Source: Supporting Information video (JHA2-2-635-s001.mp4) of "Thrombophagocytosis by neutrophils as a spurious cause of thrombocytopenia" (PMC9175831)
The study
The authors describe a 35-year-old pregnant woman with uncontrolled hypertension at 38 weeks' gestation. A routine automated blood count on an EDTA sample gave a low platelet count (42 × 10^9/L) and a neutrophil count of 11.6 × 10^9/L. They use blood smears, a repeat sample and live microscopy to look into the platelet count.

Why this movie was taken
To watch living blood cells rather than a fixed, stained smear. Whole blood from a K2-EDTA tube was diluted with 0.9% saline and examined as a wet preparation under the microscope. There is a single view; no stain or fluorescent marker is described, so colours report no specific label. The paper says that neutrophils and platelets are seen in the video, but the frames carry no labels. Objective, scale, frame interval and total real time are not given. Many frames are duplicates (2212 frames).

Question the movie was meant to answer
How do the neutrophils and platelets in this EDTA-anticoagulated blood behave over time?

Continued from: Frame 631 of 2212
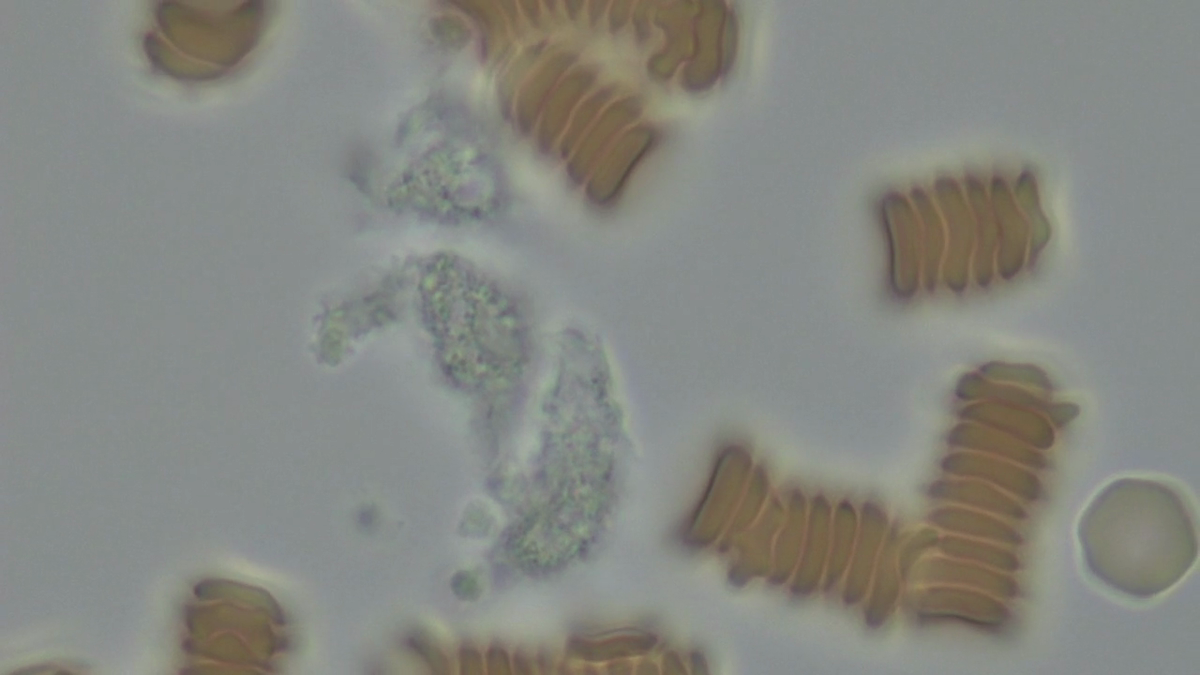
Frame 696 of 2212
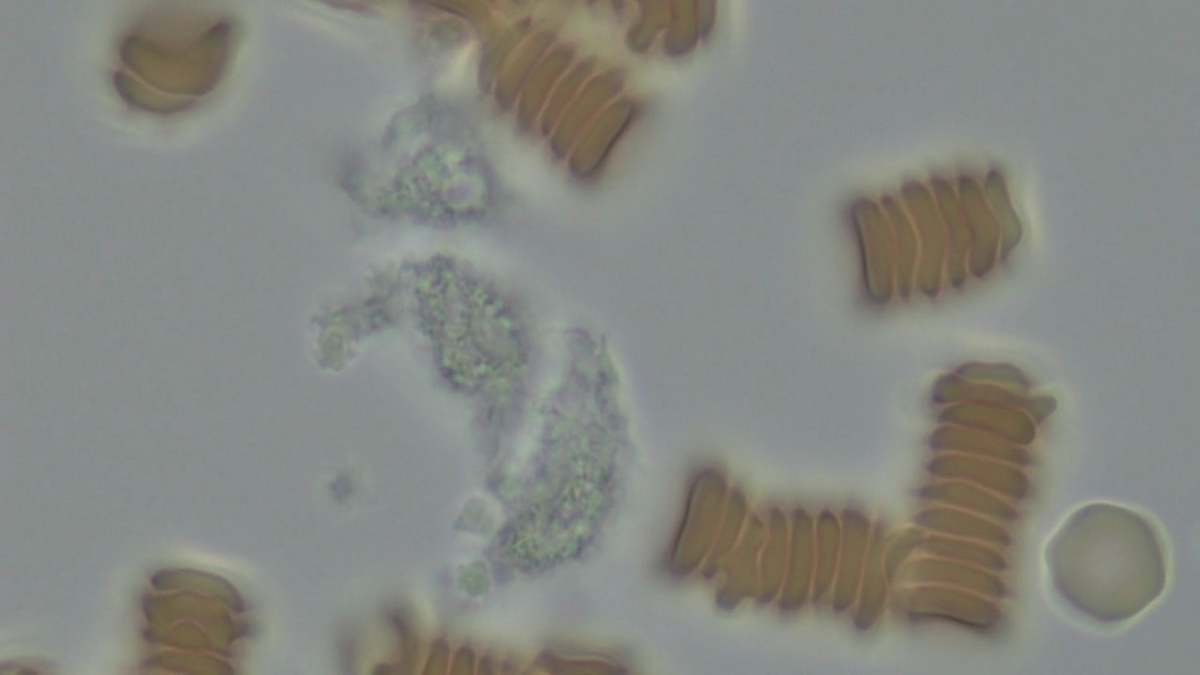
The neutrophils mostly hold their positions, though the upper cell slips a little farther downstream with the pale material at its margin. The neighbouring rouleau moves farther and swings partly away instead of carrying the cell rigidly along. That fits weak adhesion to the glass and loose red-cell contact; slow crawling in the same direction is still possible.

The outer small body beside the lower neutrophil edges slightly closer to the cell, again against the drift, so its attachment holds. It now looks pale and finely granular, which suits a platelet, but focus has shifted and a bleb is not excluded. The free small body keeps drifting away, so nothing new has been captured.

The lower neutrophil's front and rear stay almost fixed. The middle cell's side process keeps its reach, while its end looks rounder and more distinct from the stalk, perhaps from cytoplasm redistributing within it or a platelet held at its tip. The right-angled rouleaux travel on, still joined.

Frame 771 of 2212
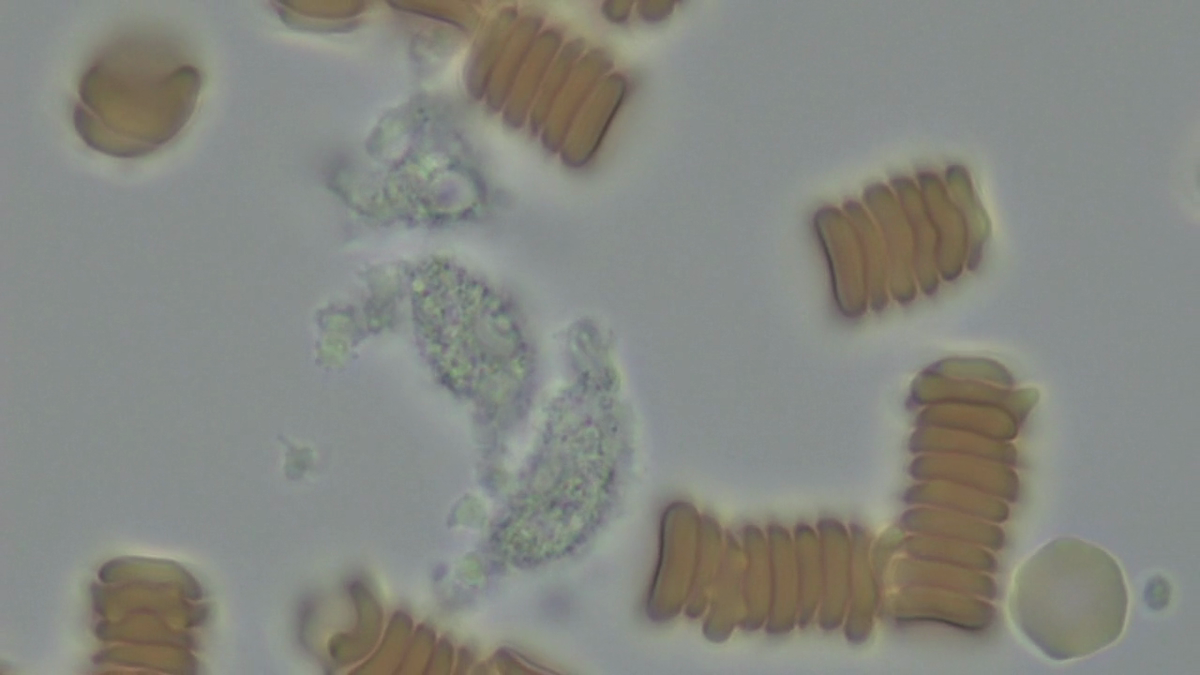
The free small body is probably a platelet with filopodia. As it drifts farther from the lower neutrophil, it shows several thin points around a compact centre, so I dismissed activation filopodia too readily; sharper focus rather than new growth could explain their appearance. A second small, compact body, perhaps another platelet, drifts in beside the single red cell, without touching a neutrophil.

The upper neutrophil keeps creeping downstream, and its rear edge follows, which slow crawling would explain as well as slipping. As focus shifts, it shows a large, sharply rimmed round space with a darker centre. This is probably a vacuole; it could be a phagosome holding an ingested platelet, but nothing is seen entering it and the dark centre could be optical.

The lower cell's front now resolves as a pale, rounded lobe on a narrower neck, which fits a protrusion or bleb, though focus contributes. Its outer attached body keeps its place at the rear, and a faint rounded sac with a dark spot resolves just beyond it. More small units are therefore attached here than first appeared.

The middle cell's side process ends in small, rounded, granular units, making attached platelets more plausible there, though a lobulated neutrophil tip is still possible.

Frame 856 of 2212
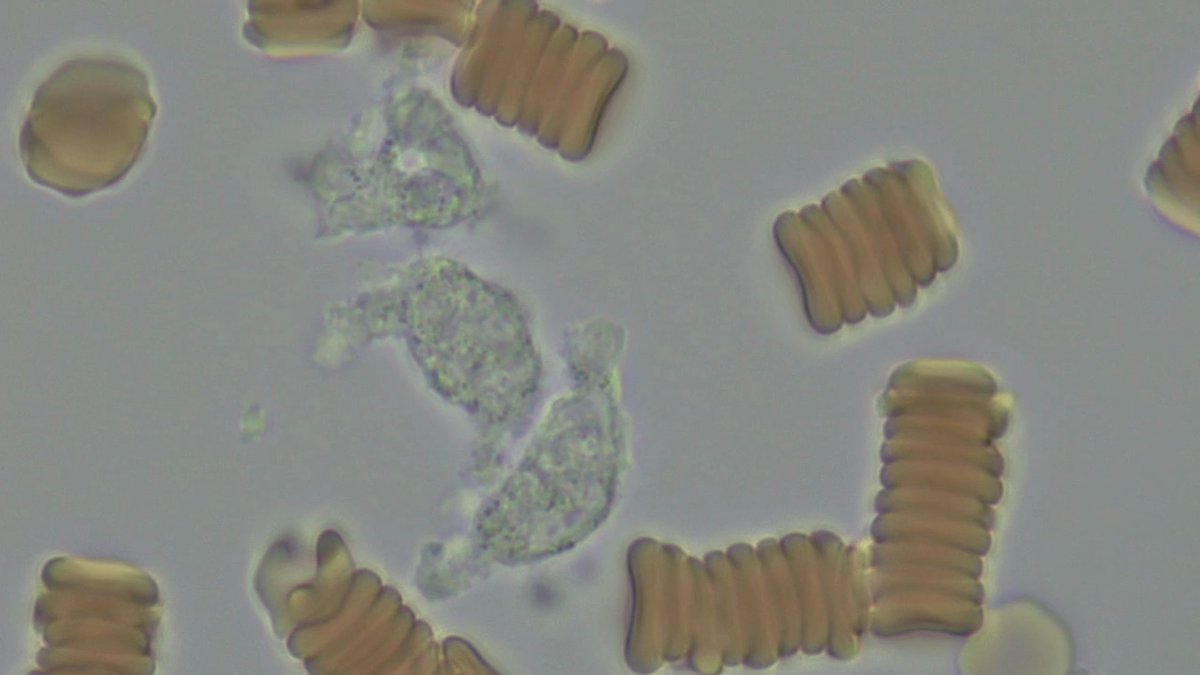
The upper neutrophil is spreading rather than simply slipping. Its downstream side fans out gradually into a broad, angular granular sheet, while its opposite edge and the neighbouring rouleau move much less. Widening ahead of a lagging edge fits an actin-driven lamella, so red-cell drag alone no longer explains this cell; flow may still bias the direction. Focus has shifted and probably flattens the clear spaces inside it.

The lower neutrophil's front lobe broadens without reaching farther, while its rear edges forward. The sac beyond its outer attached body is now in focus and clearly continuous with the cell's rear, so it is either a piece of neutrophil membrane or a platelet held on a strand; the outer body itself persists as a pale spot beside it. The paler flank body is faint, probably from focus rather than loss. Another dark body sharpens just behind the rear, without having drifted in from the plasma, so it was probably already there at another depth. The middle cell's side process keeps its reach, but its small units blur together, so platelets at its tip remain unproven.

The free, probable platelet drifts on and now looks compact, most likely through tumbling or focus. The second small body leaves beside the single red cell. Neither is captured.

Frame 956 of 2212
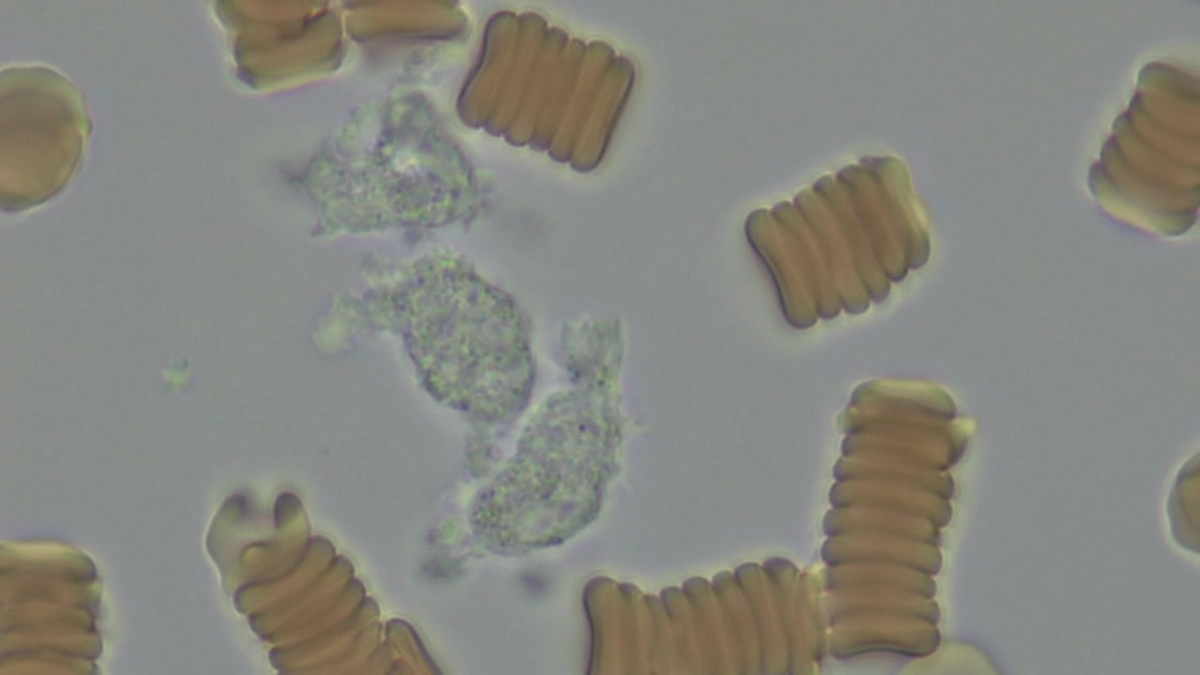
The upper neutrophil's spreading has slowed: its broad granular sheet gains little reach, and the clear spaces inside it look more filled, either by cytoplasm or through the focus shift. The rouleau beside it meanwhile swings round and separates from its red-cell neighbours, leaving a gap. The neutrophil hardly moves with it, which further weakens the idea that red-cell drag shapes it.

The lower neutrophil is edging forward as a whole. Its granules, rear and attached bodies all shift slightly along the middle cell's flank, while its front lobe becomes squarer and more granular. Added to the earlier steps, the rear has come up most of a red-cell diameter since the start and the front about half of one, so this is slow, halting crawling rather than remodelling on the spot. The sac at its rear looks smaller and darker, probably from focus. The middle cell keeps its side process, but its other process, the one reaching toward the lower cell, thins and shortens as the body rounds up.

The free, probable platelet shows thin points again as it drifts farther away, supporting persistent filopodia seen intermittently as it turns. No neutrophil captures it. The right-angled rouleaux stay joined.

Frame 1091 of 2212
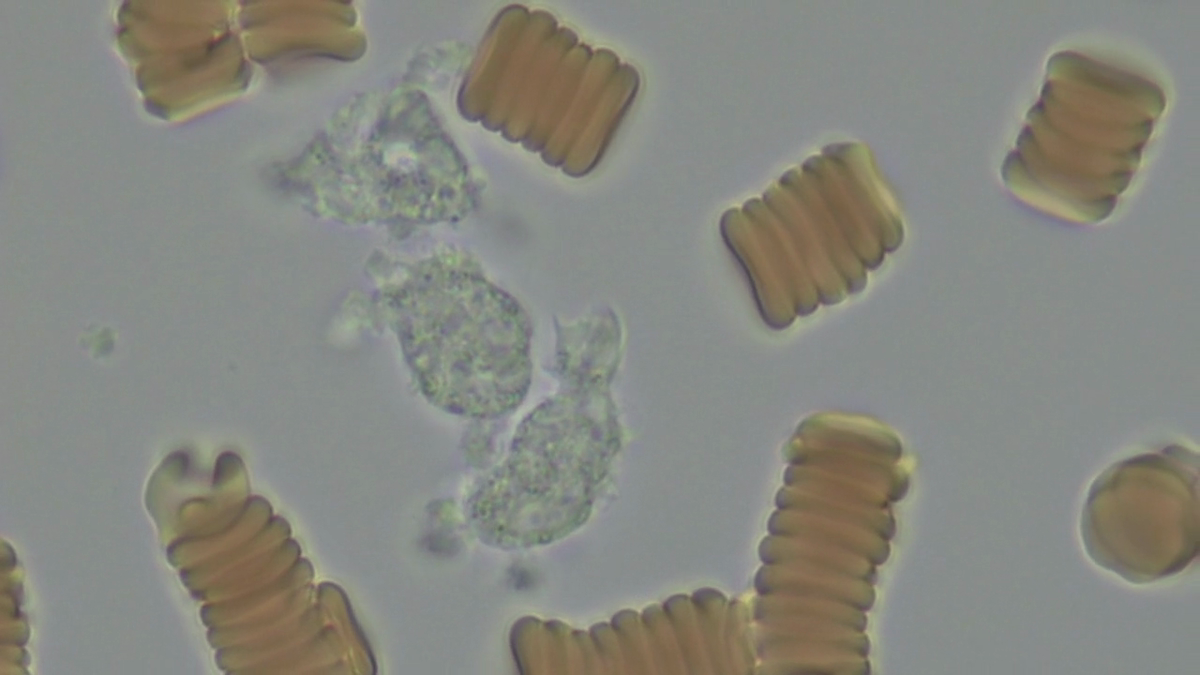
The lower neutrophil keeps advancing slowly beside the middle cell. Its body moves forward and rounds while the granule-poor front lobe flares and gains a little ground, and paler cytoplasm shows inside it, leaving a clearer neck. Actin-driven spreading in front with cortical actomyosin tension behind could separate the two this way.

The middle neutrophil rounds up. Its process toward the lower cell has shrunk to a rounded body lodged between the two cells, which could be the process's swollen end or a platelet that sat at its tip. Its side process fades and its reach shortens slightly, suggesting partial retraction, though focus contributes.

The upper neutrophil's broad sheet tapers into a point that reaches slightly farther downstream. The rouleaux on that side drift away without pulling its body along, further evidence against red-cell drag. The stationary rouleau opposite lies against a pale extension, which may help hold it.

The small bodies beside the lower cell's rear remain, and the darker one just behind it shifts far less than the free, probable platelet, suggesting tethering or slower flow near the glass. No new capture is seen.

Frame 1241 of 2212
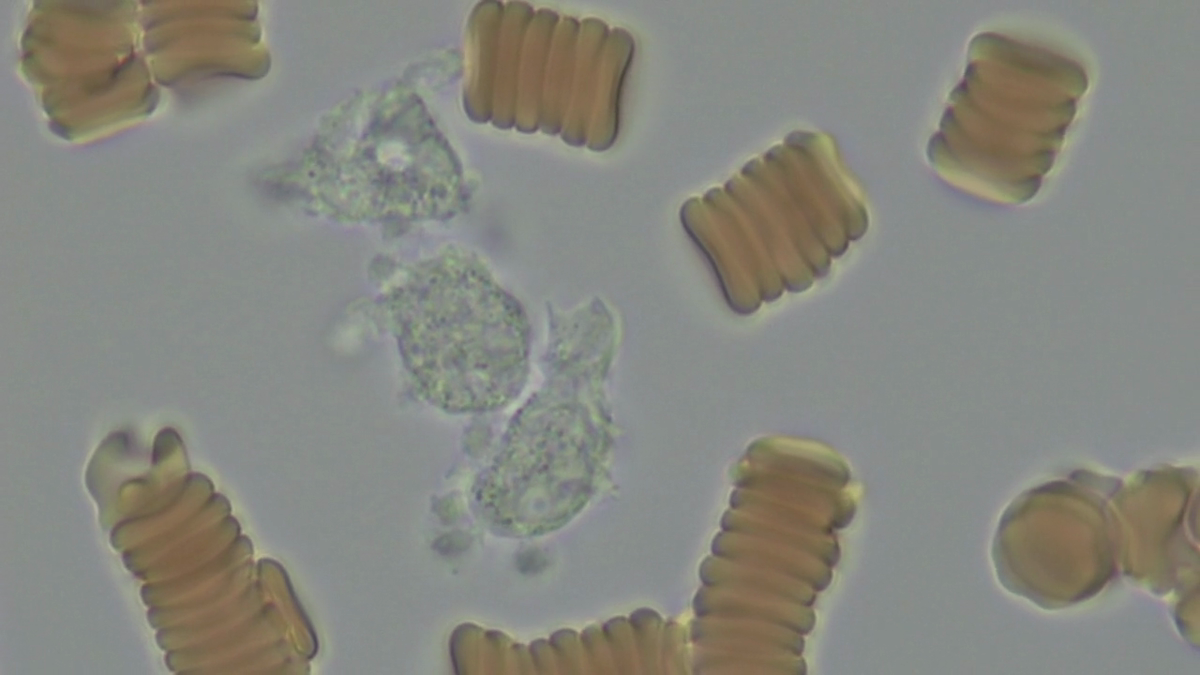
The lower neutrophil continues its slow advance. Its rear, its granules and its front all move forward a little, the front lobe flares into two pointed corners, and the neck widens so that lobe and body join more smoothly. Modest actin-driven spreading with rear contraction would fit. Paler rounded areas inside the body could be nuclear lobes, but one near the rear is sharply rimmed with a small dark dot in it, which looks more like a vacuole. It could be a phagosome with ingested material, although no uptake is seen.

The darker small body behind this cell edges toward its advancing rear, against the plasma drift. Slow flow near the glass cannot explain that, so a tether is now more likely; whether it is a platelet or a bleb stays open. The free, probable platelet leaves the field uncaptured.

The upper neutrophil's tapered point reaches a little farther downstream while its body moves only slightly. The neighbouring rouleau pivots beside its pale extension instead of drifting off, supporting a flexible contact there. The middle cell's side process remains faint, with no clear further retraction.

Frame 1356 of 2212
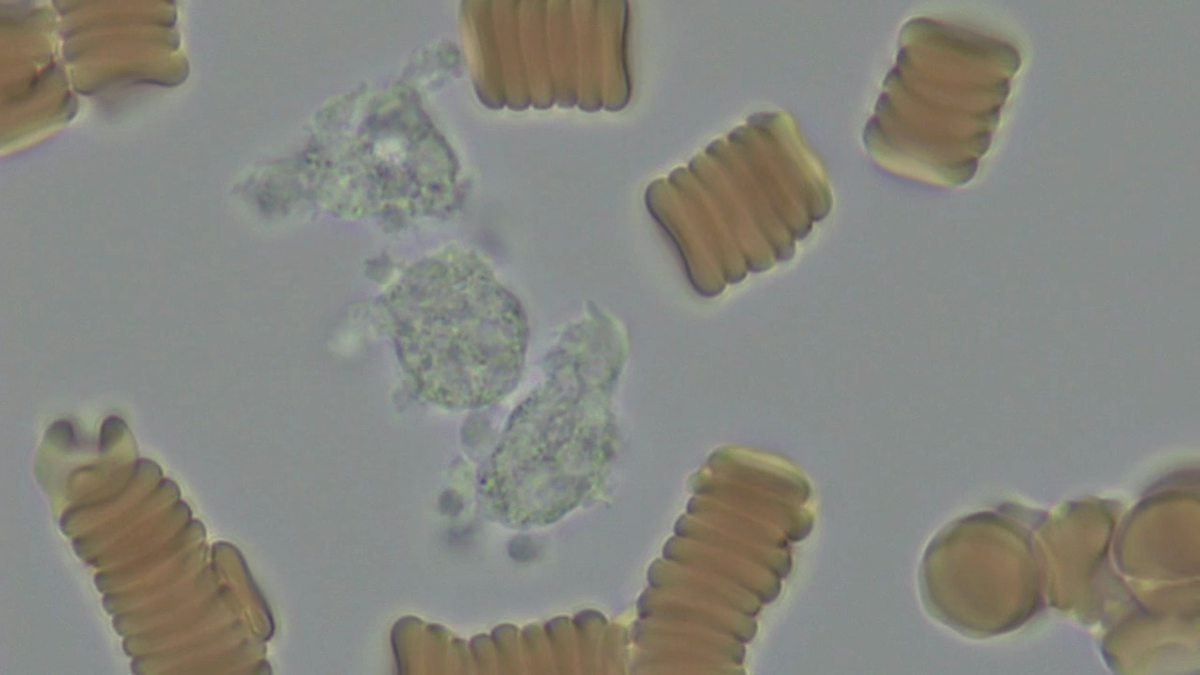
The lower neutrophil is reorganising its front while its body still creeps forward. The two-pointed lobe gradually becomes lopsided: its corner nearer the middle cell draws back and the opposite corner remains as a tapered tip, while the neck broadens into the body. Losing one protrusion while keeping another fits local actin turnover. The rear and granules keep moving up although the tip no longer gains, so the cell is now shortening as it advances.

The upper neutrophil's downstream point fills out into a blunt, granular lobe reaching a little farther, probably cytoplasm entering a protrusion, although attached platelets or focus could contribute. Its pale extension now shows a rounded end beside the pivoting rouleau.

Several small bodies along the lower cell's side and rear now resolve as separate, rounded units, mostly through focus, which makes multiple attached platelets more plausible than isolated blebs. The darker one behind the rear edges closer again as the rear moves, though partly along the drift, so this step alone is weaker evidence for a tether. No new capture is seen.

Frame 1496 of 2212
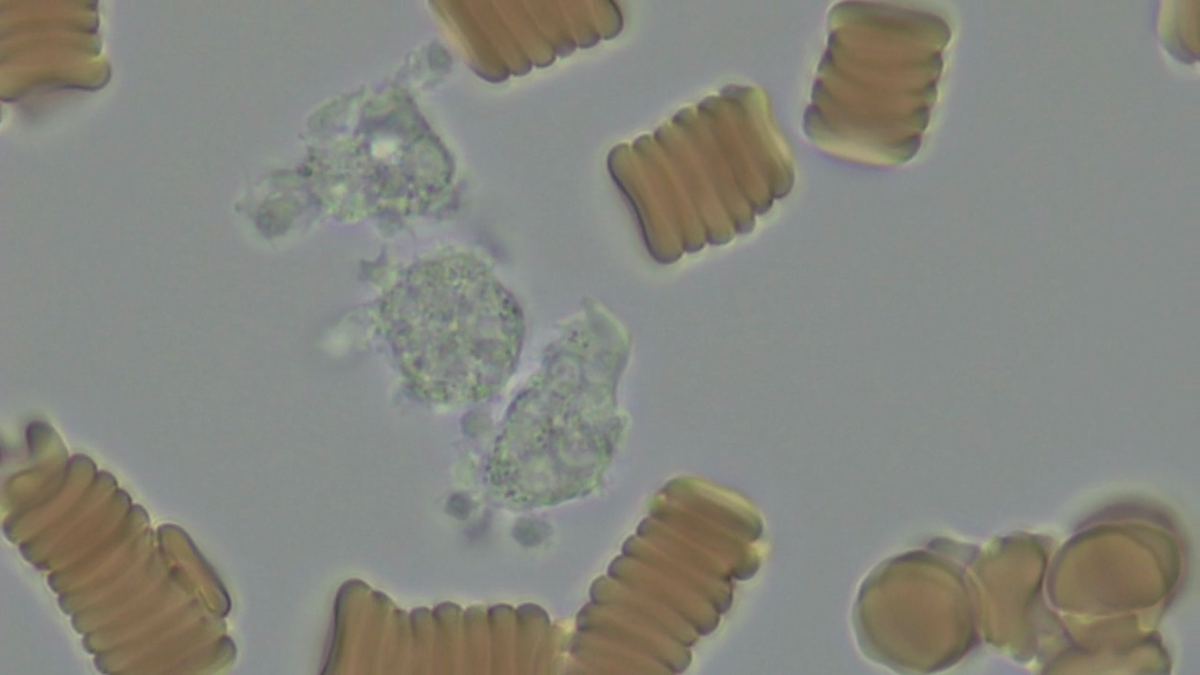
The lower neutrophil is drawing up its rear more clearly while its front tip stays almost fixed, so the cell shortens and broadens. The rear edge and the granules move gradually forward and the neck fills until lobe and body nearly merge, which fits actomyosin contraction behind a front that has stopped advancing. Since the start the rear has moved forward by more than a red-cell diameter and the body by about two-thirds of one, past a middle cell that has hardly moved: slow crawling, now running out of front. Paler rounded areas in its body remain visible, possibly nuclear lobes or vacuoles.

The dark small bodies behind it follow the rear forward, against the drift of the nearby rouleaux. That restores support for attachment, which I had weakened at the last step; they behave like tethered platelets, though blebs remain possible.

The upper neutrophil's downstream lobe gains no reach but now ends in a distinct rounded, granular knob on a narrower neck. This could be pinched-off cytoplasm or an attached platelet, with focus contributing. The neighbouring rouleau keeps pivoting beside the pale extension, and the cell holds.

Two free rouleaux close the gap between them without touching, and the joined pair stays joined. No new platelet is captured.

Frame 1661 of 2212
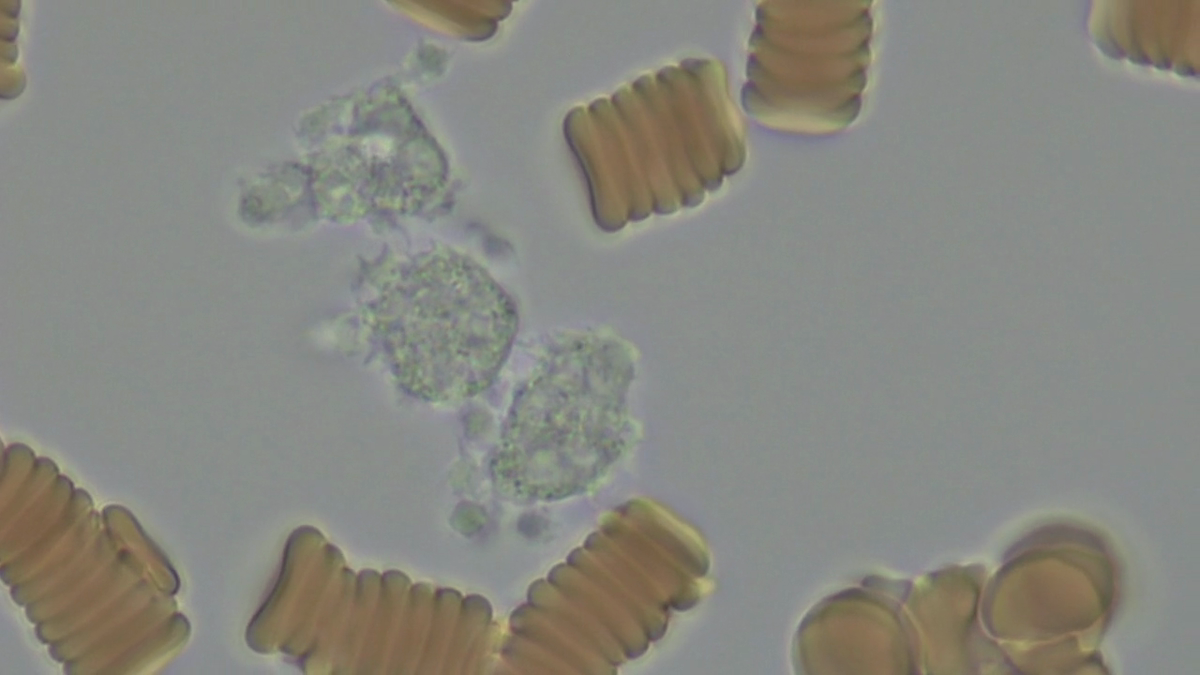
The lower neutrophil now draws in its front, so the whole cell becomes a shorter, blunter oval that keeps its place. The pointed tip retracts first and leaves a broad, slightly ragged edge, while granular cytoplasm fills the former neck and the rear edges up a little. Loss of actin support at the tip together with cortical contraction would do this. The long-lived protrusion's retraction ends the slow advance, and focus cannot explain the shortened outline.

The small bodies behind it no longer follow the rear: one hardly moves and another shifts slightly outward, yet both stay while rouleaux drift past. Loosely tethered platelets still fit best.

The middle neutrophil, still until now, begins to change. A spiky, ruffled margin grows at its shoulder above the side process, the process reaches slightly farther downstream, and the opposite edge starts to draw in, which fits a new actin-driven front.

The rouleau beside the upper neutrophil drifts off, leaving the rounded body in place at the end of the pale extension. That body thus belongs to, or is attached to, the neutrophil, and the flexible red-cell contact I proposed was weak or only apparent. A small body beside the middle cell is clearer, probably through focus; no capture is seen.

